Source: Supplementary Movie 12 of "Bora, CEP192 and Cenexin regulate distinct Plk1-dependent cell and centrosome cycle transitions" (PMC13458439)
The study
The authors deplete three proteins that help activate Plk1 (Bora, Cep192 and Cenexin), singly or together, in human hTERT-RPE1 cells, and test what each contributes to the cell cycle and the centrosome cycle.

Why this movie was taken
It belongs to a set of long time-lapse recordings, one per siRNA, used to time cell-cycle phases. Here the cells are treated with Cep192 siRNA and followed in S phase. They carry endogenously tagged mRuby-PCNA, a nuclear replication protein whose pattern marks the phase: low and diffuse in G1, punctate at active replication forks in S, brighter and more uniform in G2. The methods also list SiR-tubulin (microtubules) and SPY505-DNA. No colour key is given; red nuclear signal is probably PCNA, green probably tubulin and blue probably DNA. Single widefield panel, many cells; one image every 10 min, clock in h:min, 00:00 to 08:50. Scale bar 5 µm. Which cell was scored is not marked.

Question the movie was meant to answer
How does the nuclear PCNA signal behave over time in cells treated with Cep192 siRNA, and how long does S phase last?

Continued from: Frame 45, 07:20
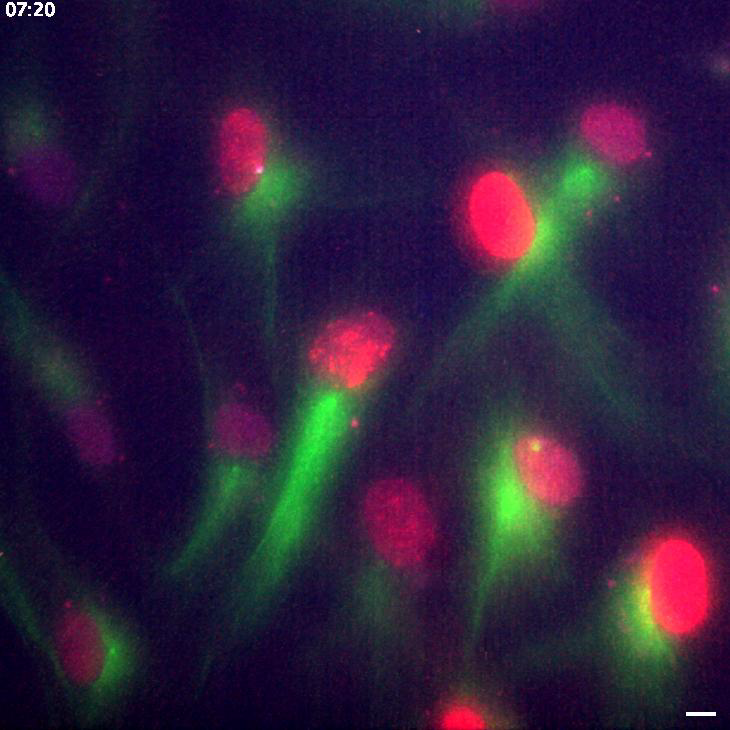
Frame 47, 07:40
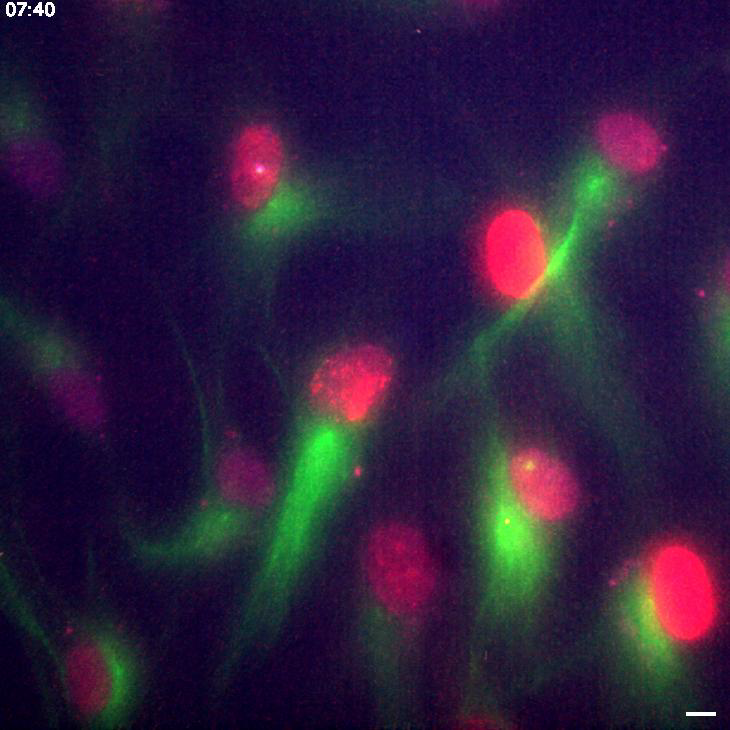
The upper-central nucleus keeps sharp foci and a broad bright region, so replication has probably lasted from at least 02:20 as it advances about 5 µm. The former upper-left cell, now below it, moves its nucleus about 8 µm. PCNA there is finely mottled, with weak spots still in their old arrangement and no clear brightening, so neither the end of S phase nor G2 can be claimed.

In the cell near the top left, a bright spot stays put while the nucleus moves about 3 µm across it. The spot has been at that same place since 00:00, before this cell arrived, so it lies on the substrate and is not a replication focus.

The fast cell's slender process fades as microtubules fill a broader front behind it; PCNA stays smooth. The lower-left nucleus keeps moving the same way, about 11 µm since 07:00, even without its fan. The diffuse tubulin beside the intense upper nucleus sharpens into a bundle curving along its edge as that nucleus moves about 7 µm, perhaps because microtubules are squeezed between neighbours. No cell enters mitosis.

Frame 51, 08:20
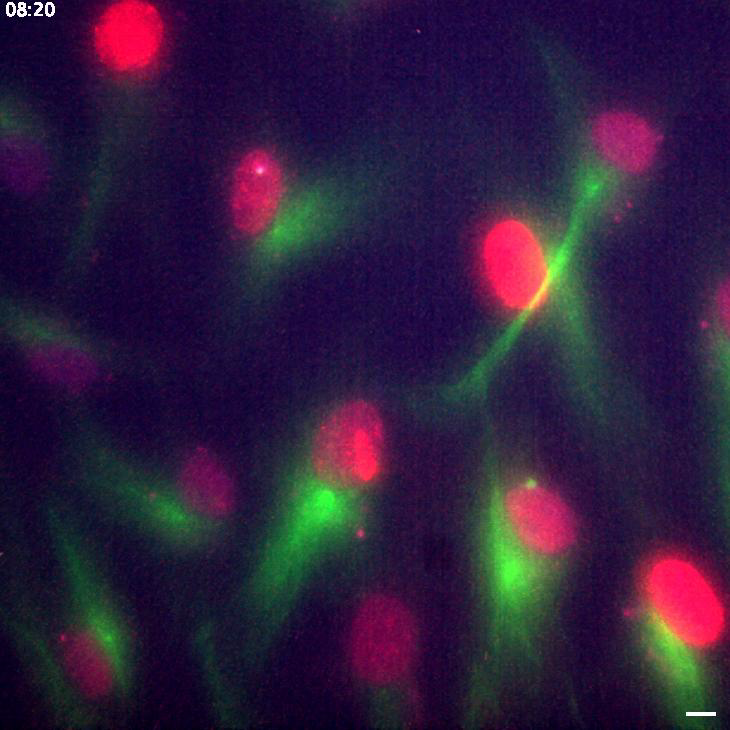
The upper-central cell is probably moving into late S. Small PCNA foci fade across most of its nucleus from 07:50 to 08:20, while the broad bright region sharpens into one compact, elongated patch. Late-replicating heterochromatin would concentrate clamps this way; the inactive X of these female cells is a candidate, but it is unlabelled. Replication there has probably lasted at least 6 h. Its nucleus advances about 10 µm while its microtubule array shortens and broadens.

The former upper-left nucleus becomes nearly diffuse by 08:20, but the whole nucleus dims by about a quarter as it nears the edge of the field, where illumination is probably weaker. Loss of contrast is therefore expected, and G2 entry remains unconfirmed.

The tubulin-positive spot that trails the fast cell lay over its nucleus at about 07:40 and now emerges at the edge as the nucleus slides about 5 µm, so it is not a replication focus. The lower-left cell extends a tapered microtubule process away from its nucleus, repolarising again. The round, intense nucleus entering at the top could be G2, though saturation hides its pattern. No cell enters mitosis.

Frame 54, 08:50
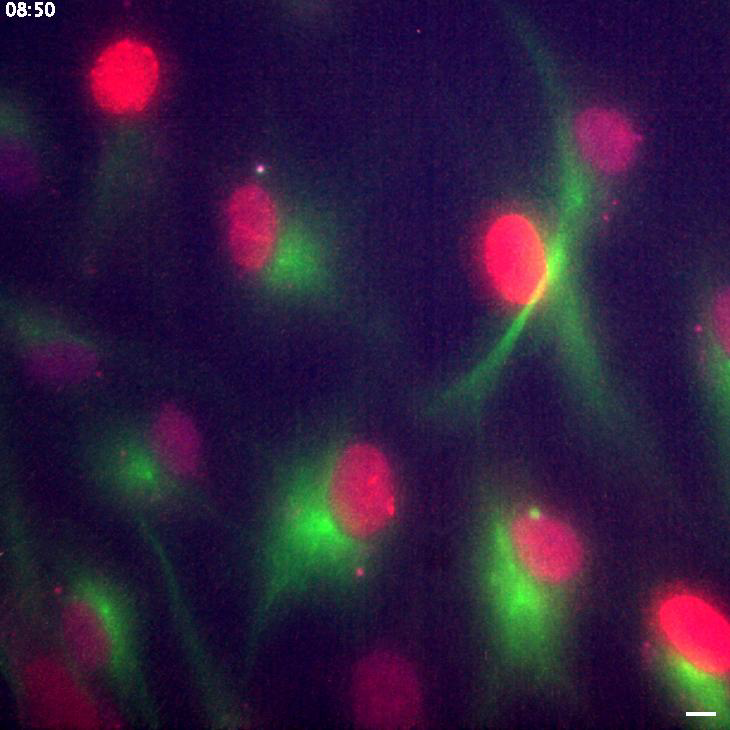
The upper-central cell is probably finishing S phase as the recording ends. Its elongated PCNA patch shortens at 08:30, breaks up by 08:40, and by 08:50 only two small foci stand out, one at the nuclear edge, in an otherwise much more even nucleus. The last late-replicating domains are probably being completed and their clamps released into the nucleoplasm. The nuclear edge stays crisp, so focus loss is an unlikely explanation. The nucleoplasm is barely brighter than at 08:20, so full G2 has not been reached. Replication has probably lasted at least 6.5 h under Cep192 siRNA, but its start was not clearly seen. Meanwhile this cell's microtubules draw into a compact, branched array beside the nucleus.

The former upper-left nucleus begins to leave view while still dim, with faint spots in their old arrangement at 08:40, so its G2 entry remains unconfirmed. The round nucleus at the top now looks granular, making S phase likelier than my G2 suggestion. The cell near the top left leaves the fixed bright spot about 5 µm outside its nucleus. No cell enters mitosis during the movie.

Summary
PCNA clamps gather at active replication forks and disperse as replication ends, so their pattern tracks S phase in these unsynchronised RPE1 cells. The upper-central nucleus gives the clearest sequence. It was mottled by 02:20, with coarse patches clear by 04:00. From 07:50 its small foci faded as one elongated patch condensed, and by 08:50 only two foci remained, so it was probably finishing. The initially upper-left nucleus looked punctate too, but its main spots kept one arrangement from about 00:20 to at least 07:00, turning only with the nucleus. Replication should turn foci over, so these spots do not show progress through S phase.

Meanwhile the cells kept migrating. A protrusion rich in microtubules usually formed first and the nucleus followed, most clearly in the fast cell. That cell sent out a new front at 01:20, lost a front between 05:50 and 06:30, and extended again by 07:00. Compact tubulin spots moved with the nuclei and were probably centrosomes, suggesting that focused interphase arrays persist under Cep192 siRNA. No cell entered mitosis, so the mitotic roles of Cep192 and Plk1 were not tested, and depletion could not be verified.

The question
Partly answered. Under Cep192 siRNA, PCNA in the best-followed cell forms coarse patches, collects into one late patch, then largely disperses (02:20, 04:00, 07:50 to 08:50). S phase there probably lasted at least 6.5 h, or about 9 h if its bright, less resolved signal at 00:00 was already replication. This is probably the scored cell: the companion siControl, siCenexin and siBora S-phase movies each open on a nucleus with faint foci and close as its foci vanish, and it alone clearly does the latter here. Those movies last 4 h 30 min, 5 h 40 min and 6 h 50 min, against 8 h 50 min here. In the siControl cell the coarse-patch stage took about 2 h 40 min (01:50 to 04:30). This cell's S phase therefore looks slower, but that is one cell per condition, and in HeLa cells S phase averages 7.2 h (PMC3447815). The movie shows that replication proceeds under Cep192 siRNA and suggests, without proving, that it is prolonged. Uniform, brighter G2 PCNA was not reached.

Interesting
First, the upper-left nucleus carried the same spots for over 6.5 h, whereas the siControl cell's pattern became largely different within about 2 h. Persistent repair sites, stalled replication or a fixed PCNA accumulation could explain it. I am confident the spots are stable, not of their nature. EdU pulses with γH2AX, RPA and 53BP1 staining would separate these.

Second, the upper-central nucleus condensed PCNA into one elongated patch around 08:20, which broke up by 08:40. Large late foci also appear in the siControl, siCenexin and siBora cells, so this is probably a normal late-S feature rather than an effect of Cep192 loss. It could be the inactive X; XIST RNA FISH with EdU and PCNA imaging would test this.

Third, the fast cell's smooth PCNA was saturating at 00:00 but weaker by 08:50, without mitosis. Its nucleus did not spread, and the upper-left nucleus brightened over the first 5 h, so flattening and bleaching are poor explanations. In RPE1 cells mRuby-PCNA falls as cells leave the cycle (PMC5464964), so exit or arrest is possible, though an early loss of out-of-focus light could contribute. Confidence is low. Confocal stacks with integrated PCNA, cyclin B1 and p21 reporters would help.

Fourth, a tubulin-positive spot trailed the fast cell from 01:10 to 08:50, closing from about 16 to 6 µm from the nuclear centre, apart from the probable centrosome ahead. It could be a midbody remnant, a displaced centriole or a dye aggregate. MKLP1, CEP55 and centrin staining would distinguish these.

